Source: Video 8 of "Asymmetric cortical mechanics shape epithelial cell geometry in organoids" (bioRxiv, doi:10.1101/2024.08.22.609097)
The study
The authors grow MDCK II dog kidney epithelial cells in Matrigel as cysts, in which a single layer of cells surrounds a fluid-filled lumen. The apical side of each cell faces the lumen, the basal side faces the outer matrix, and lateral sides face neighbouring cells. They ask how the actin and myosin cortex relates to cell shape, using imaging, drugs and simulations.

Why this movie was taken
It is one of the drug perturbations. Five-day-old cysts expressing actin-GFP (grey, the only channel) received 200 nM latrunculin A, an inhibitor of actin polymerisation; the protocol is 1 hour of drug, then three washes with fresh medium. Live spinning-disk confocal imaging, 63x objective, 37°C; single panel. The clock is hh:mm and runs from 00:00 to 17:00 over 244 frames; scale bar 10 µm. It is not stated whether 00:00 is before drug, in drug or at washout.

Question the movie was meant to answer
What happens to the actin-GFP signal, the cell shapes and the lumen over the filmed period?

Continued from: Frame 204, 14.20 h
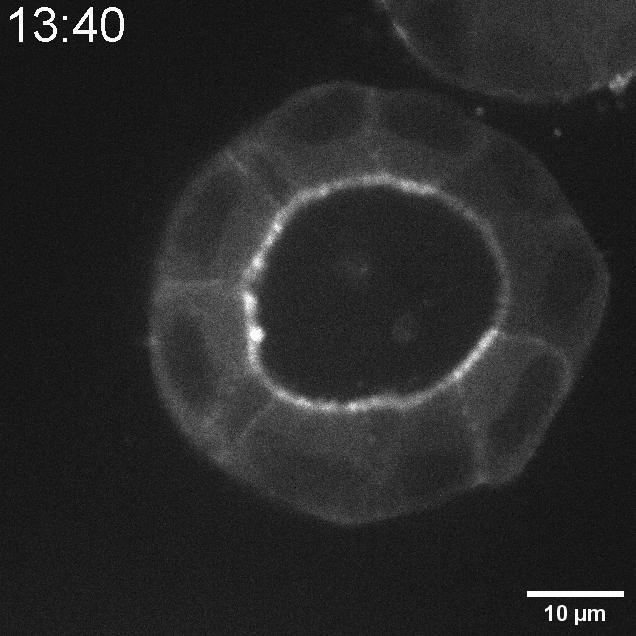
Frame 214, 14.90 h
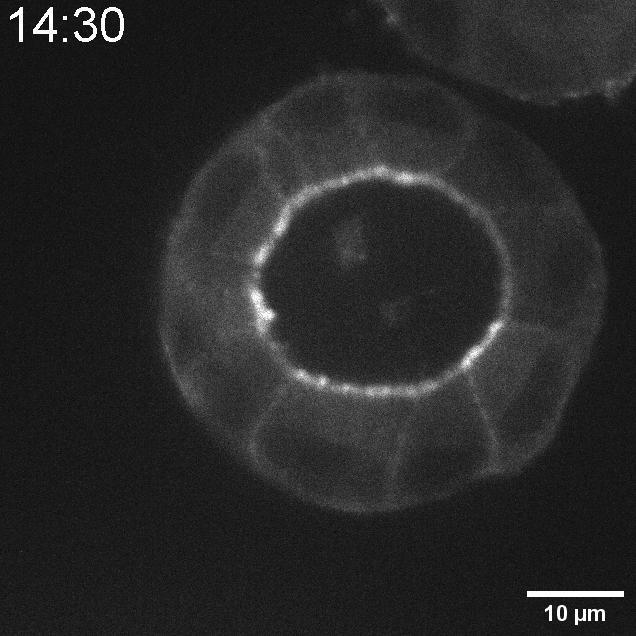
The epithelium stays sealed and polarised while the faceted cell on the left appears to narrow at its apex or leave the optical section. Its upper lateral contact is straight until 13:55, then tilts, shortens and largely fades by 14:20 as its nuclear zone shrinks. The two brightest apical foci draw together, from about 3 µm to under 2 µm apart, and the lower one protrudes more into the lumen. Apical contraction could gather actin this way, and early mitosis could obscure the nucleus. However, the contact between the two bottom cells sharpens over the same period, so a shifted or tilted section is at least as likely.

The lumen is about 26 by 23 µm, only slightly smaller, in a cyst about 46 µm wide, so pressure and tension remain near balance. The lower-right basal notch persists, supporting a lasting local deformation. The upper luminal patch grows to about 5 µm and keeps its place in the cavity to within about 2 µm, with a bright dot at its tip, so it behaves like something tethered, perhaps an apical bulge or bleb from a cell just outside the section. The second, fainter patch still comes and goes.

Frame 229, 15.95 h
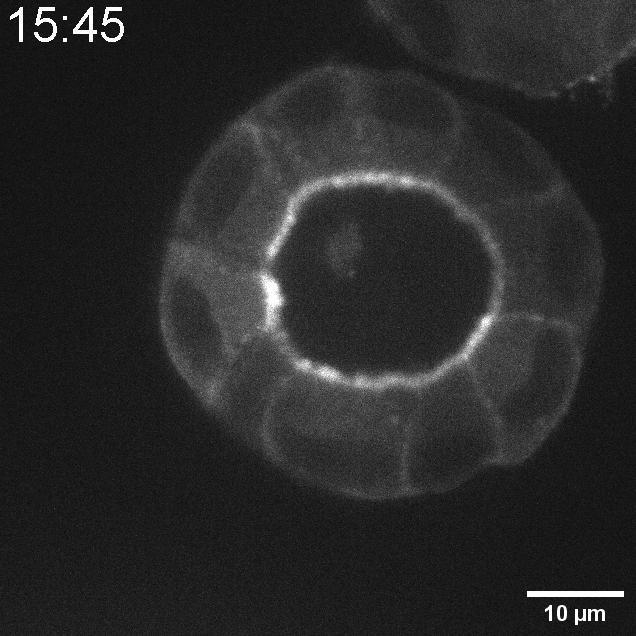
The cell at the left facet gathers its apical actin into one dense cluster while the lumen shrinks again. Its two foci merge by 15:05 into a clump about 3–4 µm long that stays bright, and by 15:45 its lateral contacts converge on this narrow apex from a much broader base holding a clear nucleus. Actomyosin contraction of the apex could produce this wedge shape, with nearby contacts pulled inward. However, contacts elsewhere blur and return between 14:45 and 15:05, and this cell's cytoplasm becomes brighter, so a shifted section may have brought in a different part of the cell, or another cell. A clear nucleus by 14:45 makes the early mitosis suggested at 14.90 h unlikely.

The lumen is now about 24 by 21.5 µm, roughly a tenth smaller in area, within a cyst about 45–46 µm wide. Inward thickening has therefore probably resumed, although the section shift could contribute. The apical band stays continuous, and the lower-right basal notch persists.

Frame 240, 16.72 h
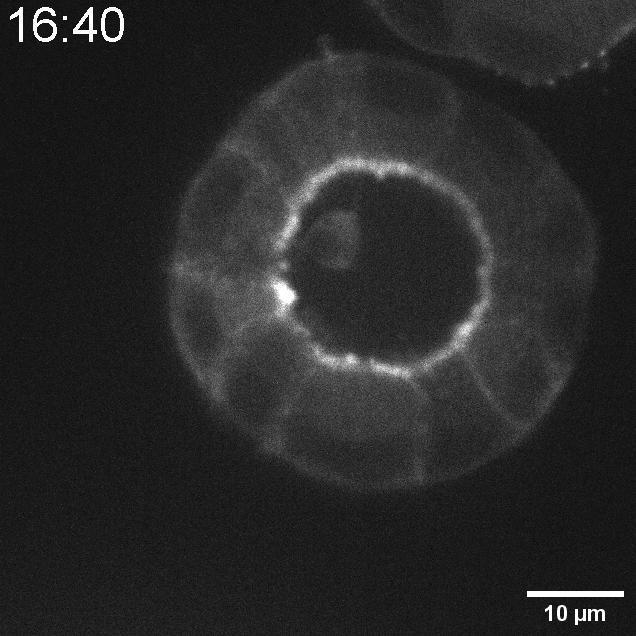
The cell on the left compacts its apical actin further, while the rest of the epithelium holds its shape until a late, abrupt change. Its actin-GFP cluster becomes a wedge pointing into the lumen by 16:05 and only about 2–3 µm across by 16:40, still at the convergence of its lateral contacts. Local apical contraction remains plausible, though a small actin-filled protrusion would look similar.

The lumen goes from about 24 by 21.5 µm to a rounder 21.5 µm, but most of the narrowing comes after 16:30, just as several lateral contacts blur. A shifted section therefore probably explains much of it, along with the dim gaps beside the cluster and along the bottom, which need not be breaks in the cortex.

The lower-right basal notch smooths out from about 16:15, before that shift, so basal tension may have evened out. A small basal protrusion appears at the top by 16:30. The luminal body has kept its place in the cavity since 15:45 and now shows a rounded rim about 5 µm wide around a darker centre. A stationary, rimmed body fits a bleb or bulging apical surface attached just outside the section better than drifting debris, though an adhering cell fragment would look similar.

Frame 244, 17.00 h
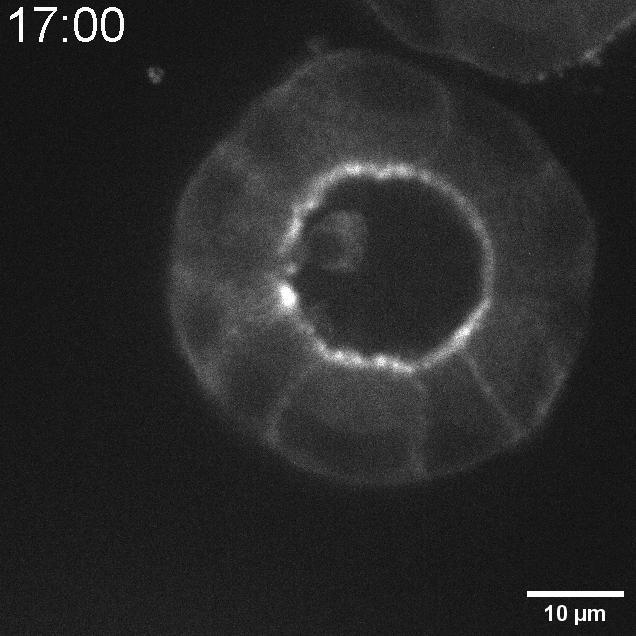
The cyst ends the movie with its apical cortex rebuilt and its lumen sealed, and changes little in these last 20 min. The lumen is about 21–22 µm across, within a cyst about 45–46 µm wide. The dim gap at the bottom fills by 16:45, so it was not a lasting break in the apical cortex; the faint stretch beside the left cluster persists. That cluster narrows from a wedge to an oval about 2 µm wide, consistent with continued apical compaction, but nearby lateral contacts blur as a lower-left contact sharpens, so the section is still shifting.

Over the whole movie, an hour of latrunculin fragmented apical actin and let the lumen swell without collapsing. Washout made the band continuous within about an hour, but at only about two-thirds of its untreated signal; apical enrichment over the cytoplasm matched the untreated level only by about 09:30–10:25 and now exceeds it by about a quarter. Nor is the shape a return to baseline: the untreated lumen was about 30 µm across with 7 µm cells, which are now about 11–12 µm tall. Without an untreated cyst followed as long, this slow thickening and late actin gain cannot be assigned to the drug; altered tension, fluid loss, growth and division or section drift could contribute.

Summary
MDCK cells form a sealed monolayer in which an actin-rich apical cortex faces a pressurised lumen. Before drug (first clock, 00:00–00:25) the apical actin-GFP band was continuous and steady, the lumen about 30 µm across and the cells about 7 µm tall. In latrunculin (second clock, 00:00–01:00) the first image already showed a band about 30% dimmer and a lumen with about a fifth more sectional area. The band turned grainy within 10 min and was mostly separate foci by 1 h, at about half its untreated signal. The lumen became scalloped and reached about 36 µm, and basal blebs grew. Lost filaments were probably not replaced, so the slackened apical surface yielded to pressure while the junctional seal apparently held.

After washout (third clock) the lumen peaked near 00:20, with about three-quarters more sectional area than before drug, then shrank. The band was nearly continuous by 00:50, but only about two-thirds as bright as before drug. Cells regained height by about 07:00. Two cells rounded, domed into the lumen and split at about 06:35 and 07:35, so division resumed. From 08:00 the epithelium thickened inward: the lumen fell to about 27 by 24 µm at 13:40 and 21–22 µm at 17:00, with cells 11–12 µm tall, while the outer width, about 50 µm at its peak, returned to about 46 µm, near its untreated value.

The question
The movie answers this well for the first hours. Actin-GFP fragments at the apical surface in drug and rejoins within an hour of washout; its full enrichment over the cytoplasm takes until about 09:30–10:25. Cells thin, their apical outline scallops and the base blebs, then these changes largely reverse. The lumen swells substantially and never collapses. Two other cysts in the authors' companion latrunculin movie dim and swell at the same step, so section drift is an unlikely main cause, although no medium-only control was shown. The later lumen shrinkage and thickening (compare baseline with 17:00) are clear, but without an untreated cyst filmed equally long they cannot be assigned to latrunculin. Tension, pressure and seal were inferred, not measured, and one section shows only part of the cyst.

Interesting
First, swelling and shrinking seem to be different processes. During drug the tissue's sectional area hardly changes as the lumen expands, so the same cells stretch around more fluid. From about 05:00 that area rises by roughly a third, so fluid loss alone does not explain the late shrinkage. Growth and division could add cell volume, and two divisions fall in this window. I am moderately sure; 3D volume and nuclear counts, with untreated controls, would test it.

Second, the apical cortex overshoots: by 17:00 its enrichment over the cytoplasm is about a quarter above baseline, and it is more beaded. Much of its absolute brightening is shared with the cytoplasm and the neighbouring cyst, so expression or imaging depth contributes. One cell gathers its actin into a cluster where lateral contacts converge (15:05–17:00), perhaps an apical constriction, microvillar cluster or protrusion; 3D imaging with myosin and ezrin markers would help.

Third, a rounded body grows in the lumen from about 13:35 to about 5 µm wide and keeps its place for hours, so it is probably attached to the apical surface outside the section, for example as a bleb or bulging cell. Its origin is uncertain; a z-stack with membrane, DNA and caspase reporters could identify it.

